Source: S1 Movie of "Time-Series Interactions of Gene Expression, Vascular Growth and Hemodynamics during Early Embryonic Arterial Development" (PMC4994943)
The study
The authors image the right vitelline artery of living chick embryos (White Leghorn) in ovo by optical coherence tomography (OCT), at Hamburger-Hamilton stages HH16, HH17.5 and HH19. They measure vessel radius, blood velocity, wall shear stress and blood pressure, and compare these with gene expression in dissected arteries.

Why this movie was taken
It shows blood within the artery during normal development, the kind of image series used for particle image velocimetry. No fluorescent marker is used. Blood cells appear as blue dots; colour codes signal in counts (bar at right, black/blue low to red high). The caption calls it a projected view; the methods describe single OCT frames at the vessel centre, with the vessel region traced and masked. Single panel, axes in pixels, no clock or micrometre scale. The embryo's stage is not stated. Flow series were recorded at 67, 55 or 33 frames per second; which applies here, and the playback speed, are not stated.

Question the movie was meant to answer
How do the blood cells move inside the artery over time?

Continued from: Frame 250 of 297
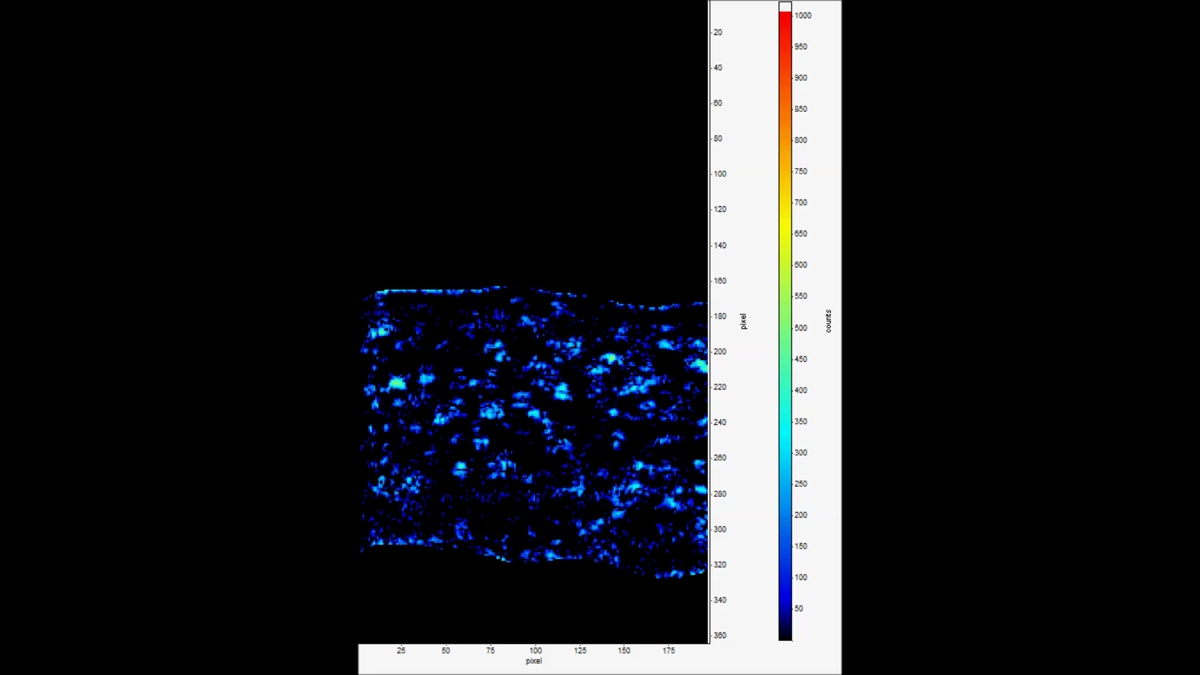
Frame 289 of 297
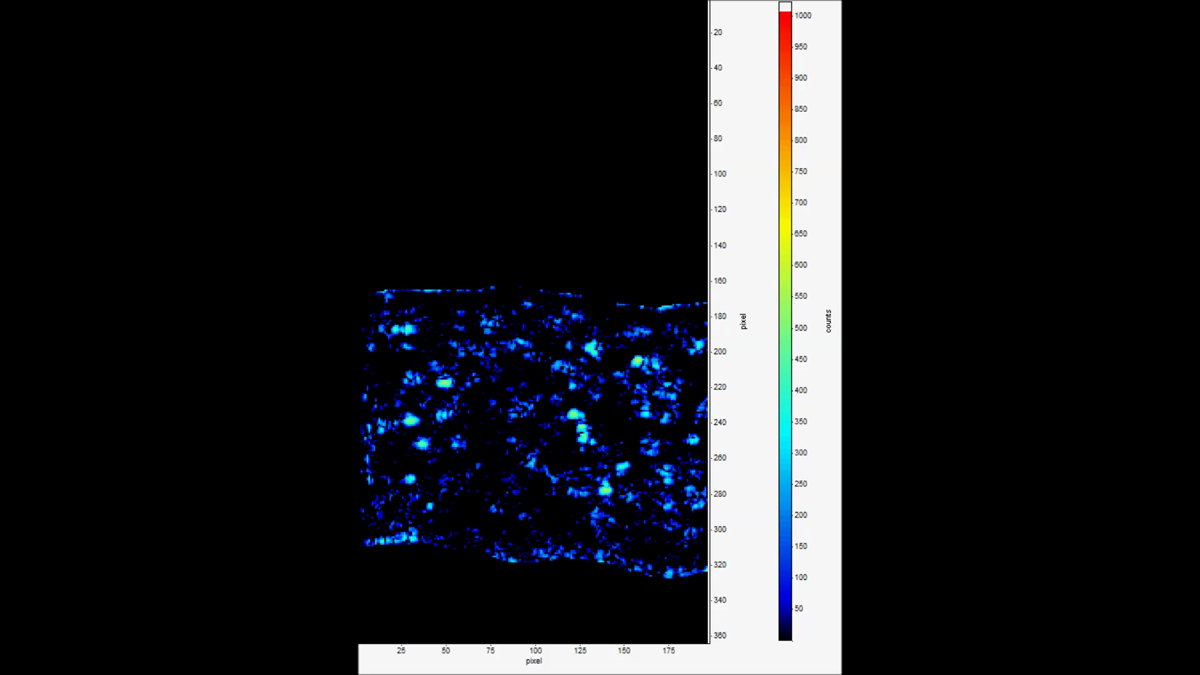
The artery's blood completes another decay, pauses, then reverses. One bright cell in the upper core can be followed throughout: it advances about a tenth of the visible segment from frame 250 to 257, about 6% more by 263 and 2% by 269. It halts by 276, then retreats about 3% and 5%. Other cells share this course, and by 289 a deep cluster has also backed up. Cells near the upper wall move more slowly in both directions. The endothelium therefore probably feels falling, near-zero, then reversed shear.

The deep bright cell seen at 257 fades, and a similar one appears nearby at the same depth at 283. It may have tilted or shifted within the section, or been replaced.

Turnarounds now fall near frames 88, 180 and 270, so the beat is regular. Each image is held for three movie frames, so ninety frames are about thirty recorded images. At the listed recording rates that would be about 0.45, 0.55 or 0.9 seconds per beat. The two faster rates come nearer to the roughly 2.5 Hz typical of HH18 (PMC3402486), though the rate used here is not stated.

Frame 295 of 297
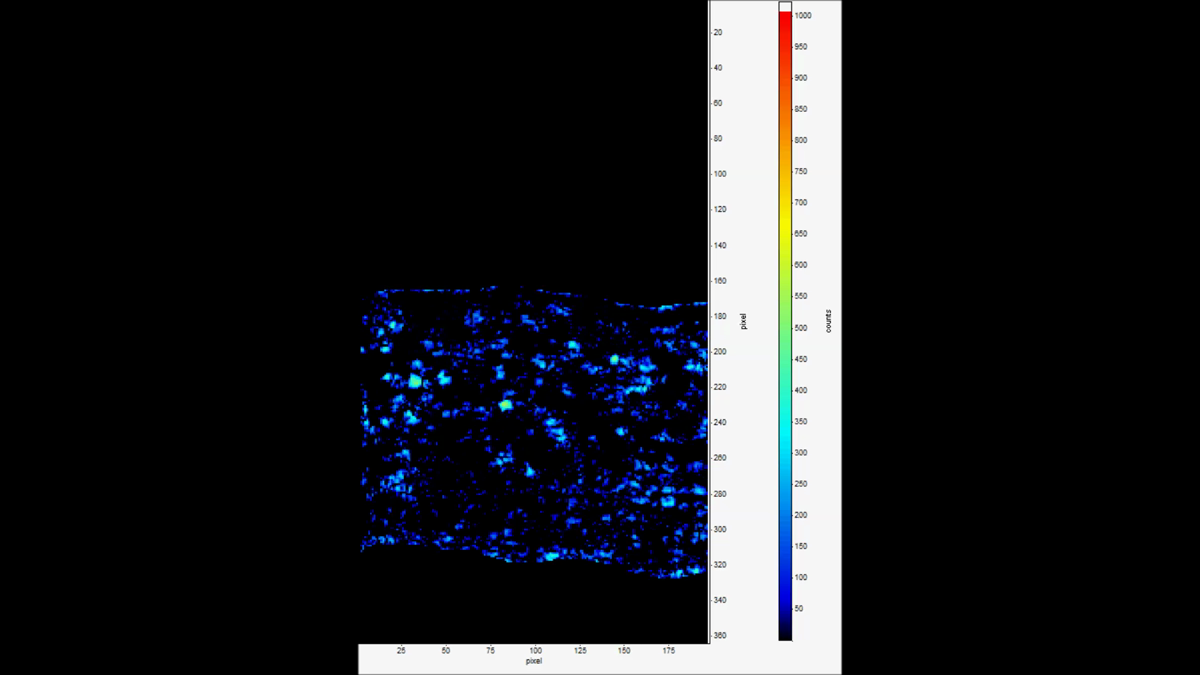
The artery's blood is still flowing backward, at a fairly steady pace, as the movie nears its end. Core cells, including the bright one followed earlier, retreat about 4% of the visible segment with each new image, to 292 and again to 295. Cells in the upper lumen retreat about 2.5%, and those closest to the upper wall less still. The endothelium therefore probably feels modest reversed shear, near the strongest of this backflow phase; the lowest layer is less clear.

A core cell brightens while retreating with its neighbours, and the deep bright cell from 289 has no secure successor. Both fit cells tilting or crossing the thin section, rather than changes in speed.

The backflow is now about 25 frames old, and the two earlier complete reversals lasted a little over 30. Regular beats would put the next surge near frame 303, after the recording ends, so its absence fits the inferred cycle without testing it.

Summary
The vitelline artery carries blood from the embryo's aorta to the yolk sac, driven in pulses by a looped heart tube that still lacks mature valves. Here the blood moved in a regular cycle of about 90 movie frames: surge, decay, pause, reversal. Each image is held for three frames, so a beat spans about 30 recorded images.

The movie opens in a slow backflow (frames 1–31). Surges began near frames 32, 122 and 213. During each, single cells were replaced too fast to follow. Shared forward motion became readable again about 25–30 frames later, and the blood then nearly stopped and reversed near frames 88, 180 and 270. Complete backflows lasted a little over 30 frames, about a third of the cycle; the last was still under way at 295.

Cells near both walls moved more slowly than those in the core, both forward and backward, so the flow is sheared and endothelial shear probably rose, fell and reversed each cycle. The traced mask prevents any conclusion about wall pulsation.

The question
The cells move mainly along the vessel axis, surging, slowing together, pausing and briefly reversing. The movie answers this well for slow phases: frames 67–82 and 250–269 show deceleration, while 7–31, 94–121, 186–214 and 277–295 show backflow. Frames 31–37, 121–127 and 214–220 capture the abrupt onsets.

Peak motion cannot be read from single cells. Averaging the three beats at matching phases gives a tentative core shift of about a third of the visible segment per image, nine or ten times the fastest backflow. Backward travel is then roughly a tenth of forward travel, so transport is strongly net forward. Forward is inferred from the abrupt surge, because the vessel's orientation is not shown. Without a scale, speed cannot be given. The listed recording rates would give 134, 110 or 66 beats per minute if no images were dropped; about 2.5 Hz is typical at HH18 (PMC3402486).

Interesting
First, backflow recurs each cycle and exposes endothelium to oscillating shear. I am confident of reversal, but unsure of its cause. In the HH18 chick the outflow tract closes after ejection and prevents backflow (PMC3402486), so arterial recoil or wave reflection may matter more than regurgitation. Simultaneous OCT of heart and artery, with an oriented vessel, could separate these. In zebrafish heart valves, reversing flow drives the shear-responsive gene klf2a (PMC2773122); whether this artery's genes respond similarly could be tested.

Second, the cell arrangement at frame 193 closely reproduces that at 167, after a reversal, and frames 262 and 283 match in the same way. Slow blood may therefore retrace its paths with little mixing. I am fairly sure, for slow phases only. Tracking individual labelled cells in three dimensions would test it.

Third, cells look sparse and spread across the lumen, with no obvious packed core or persistent cell-free wall layer. This fits the low haematocrit that led others to model early chick blood as Newtonian (PMC3402486). My confidence is low, because weakly scattering cells may be hidden. Haematocrit sampling and labelled-erythrocyte imaging would check this.

